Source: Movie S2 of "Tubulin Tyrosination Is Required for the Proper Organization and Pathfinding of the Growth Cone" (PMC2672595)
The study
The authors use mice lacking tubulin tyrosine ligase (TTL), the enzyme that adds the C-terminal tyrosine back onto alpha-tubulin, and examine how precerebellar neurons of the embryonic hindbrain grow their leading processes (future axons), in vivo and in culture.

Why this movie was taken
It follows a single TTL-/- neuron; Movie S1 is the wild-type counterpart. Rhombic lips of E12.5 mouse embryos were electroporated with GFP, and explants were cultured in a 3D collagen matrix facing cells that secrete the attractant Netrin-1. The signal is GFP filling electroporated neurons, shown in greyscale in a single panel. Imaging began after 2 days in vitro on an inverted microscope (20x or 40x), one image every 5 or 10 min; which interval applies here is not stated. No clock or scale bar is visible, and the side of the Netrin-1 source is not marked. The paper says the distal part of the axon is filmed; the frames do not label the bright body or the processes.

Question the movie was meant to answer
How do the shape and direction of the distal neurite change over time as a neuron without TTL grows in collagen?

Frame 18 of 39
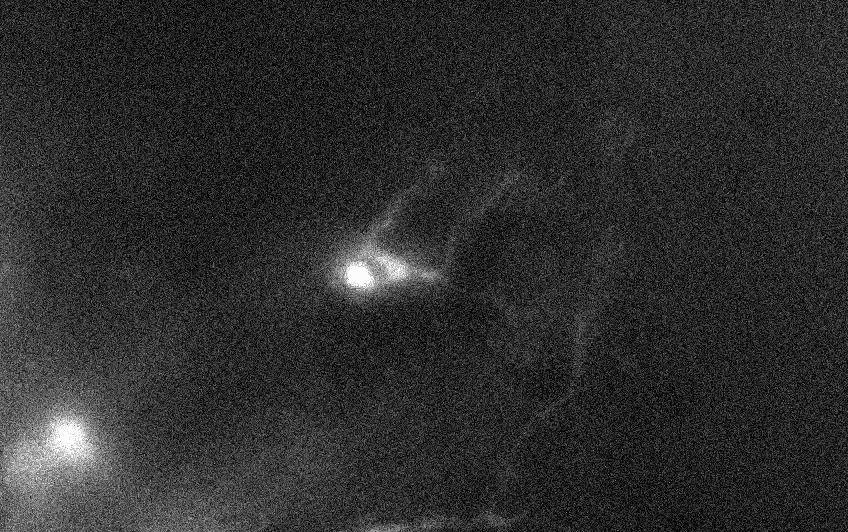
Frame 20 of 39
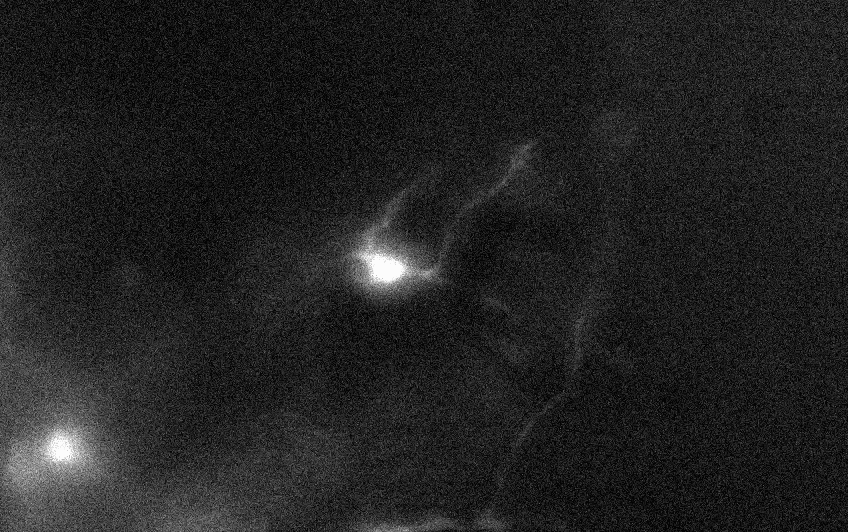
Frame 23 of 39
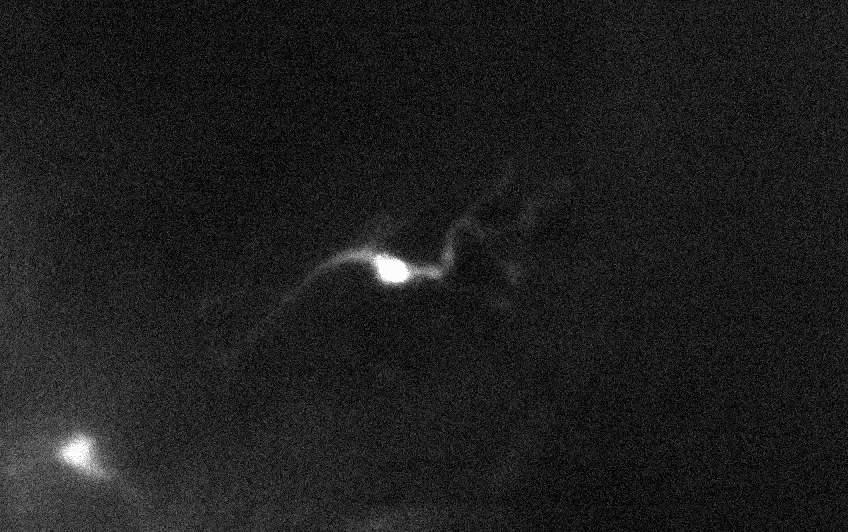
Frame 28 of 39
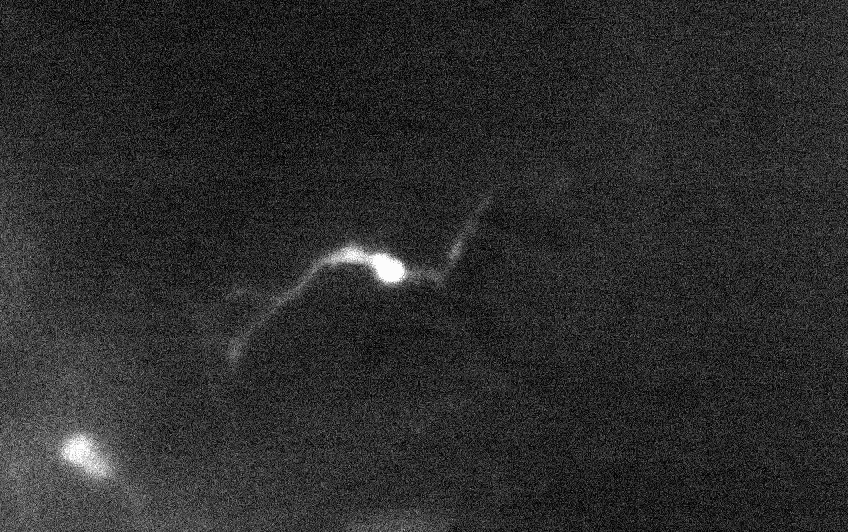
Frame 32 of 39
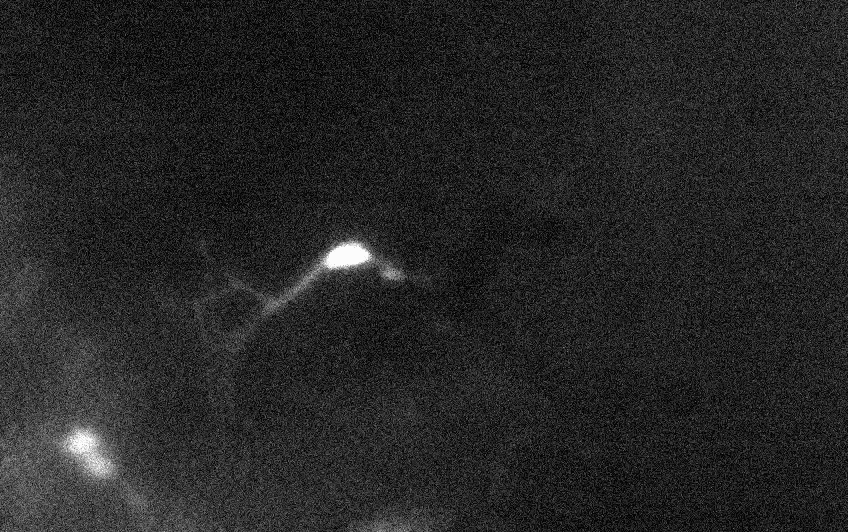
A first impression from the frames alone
The TTL-/- neuron reverses polarity: the rear process fills while the front empties, and only then does the nucleus move. The frames show the explant-facing process thickening from frame 24 to 28 while the bent leading process loses its second arm, then its distal end. The nuclear region stays put until frame 30, stretches into the rear swelling in frame 31 and rounds up there in frame 32. The second cell stays similarly sharp, so focus alone is a poor explanation for opposite changes in the two processes. Inference: the poles compete for microtubules or cytoplasm, and polarity is decided in the processes before the nucleus follows. Detyrosinated microtubules are known to resist some depolymerising motors, so a full reversal without TTL is not a trivial expectation. One cell cannot show that TTL loss causes it.

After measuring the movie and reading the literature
Stalled mutant neuron turns back through rear process
In one filmed neuron lacking a tubulin-modifying enzyme, which stalled near the edge of its tissue, a process at the back thickened before the cell body jumped into it and the front arm withdrew; the paper already shows this same cell turning around, and this way of reversing is known in other migrating neurons.

The tests that would tie this to the missing enzyme were not possible: no reversal counts by genotype, no centrosome or microtubule label, and no z-stack. The count is one reversal in one cell. Figure 4 also speaks against a broad claim, since nuclear migration out of 36 wild-type and 26 TTL-/- explants is reported not to differ.

What is seen is real. The cell moves right in frames 1-9, pauses with several short-lived arms (shuffling up to 18 pixels rightward at frames 19-20), and later leaves to the left. Its bright body then holds within a few pixels to frame 30, moves 35 pixels into the rear swelling in frame 31, stretched, and rounds up in frame 32. Before that step the rear/front signal ratio rises from 0.58 to 3.59; a second measurement agrees. Ratios matter because each frame is rescaled.

Three results narrow the first reader's account. The operator refocused between frames 22 and 23, and a blurred rear process was already present, so its birth and early thickness are unknown. The ends do not simply trade: both brighten from frame 23 to 25, they oppose from 25 to 27, and the rear then levels off while the front dwindles. And the asymmetry does not time the jump, as it is present long before most steps. Competition for microtubules or cytoplasm therefore stays an inference.

A process being ready before the nucleus follows is how this cell moves in either direction: in 7 of 7 steps of 14 pixels or more, about five episodes, the side it moved to was already the brighter one. In the wild-type cell only one step is usable, at frame 62, and it fits; the three other flagged steps are weak or due to saturated lobes. No reversal appears in the three other movies, but only that one contains a cell body.

The nearest paper opened, PMC10695954, describes interneurons growing a new process from the soma, the nucleus entering it and the old leading process retracting. Brief reversals are frequent in control interneurons (PMC11412908).

The source paper shows this cell. Figure 6B draws it turning, with arrows right, both, then left beside the explant edge, and its captions state failure to exit and change of direction. By appearance the movie files are exchanged, so this is the explant-exit assay, not a distal axon in collagen. What is left as new is the frame-by-frame order in one neuron. I rate it confirmed, reported in substance, and low in interest.

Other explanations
1. Focus or depth change makes the rear look fuller and the front emptier (8% for f23-32; likely for the sudden appearance at f22-23). For: real refocus and an earlier blurred rear process. Against: steady sharpness f23-32, front shortens stepwise, body relocates.
2. Display rescaling (under 3%): cannot change within-frame ratios.
3. Cytoplasm flows from the emptying front to the rear (20% as a main contributor). For: f25-27. Against: both ends brighten f23-25, rear plateaus while front falls. Untested: no volume measure.
4. Reversal caused by TTL loss (cannot tell; about 10% that it is shown to be specific). For: the paper says wt cells exit straight and few TTL-/- cells do. Against: 1 cell here; Fig. 4A-C reports no difference in nuclear migration out of 36 wt and 26 TTL-/- explants; reversals occur in control interneurons.
5. Tissue drift (under 2%): second cell moves 8 px or less.

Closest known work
Nearest: PMC10695954 (opened). Cortical interneurons can grow new branches from the soma/swelling, the centrosome selects a new leading process in which the nucleus migrates, and the former leading process retracts, giving polarity reversals. Same sequence; different neuron type, TTL not altered, centrosome followed.
PMC2672595 (source, opened): same cell and same reversal; order and lag not measured.
PMC11412908 (opened): control MGE cells show frequent, very brief reversals; active PAK3 makes them longer and more frequent. Not TTL.
PMC4522564 (opened): frequent reversals of MGE cells on N-cadherin. Not TTL.
PMC9315229 (abstract only): TTL level alters directionality of migrating epithelial cells.
Left as new: only the frame-by-frame order within this 1 cell. No paper found counting reversals in TTL-/- neurons.

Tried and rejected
Focus as the whole explanation: rejected for f23-32 by steady sharpness, kept for f22-23.
Display rescaling: rejected by within-frame ratios.
Drift: rejected by the second cell.
Front-to-rear transfer: weakened by both ends rising f23-25 and the rear plateau.
Asymmetry as a timer for the jump: rejected, it exceeds 1 long before most steps.
Automatic wt steps f41 and f52-53: discarded as weak or as switching between saturated lobes, after viewing them; they did not support the reading.
Rear skeleton length: unreliable.

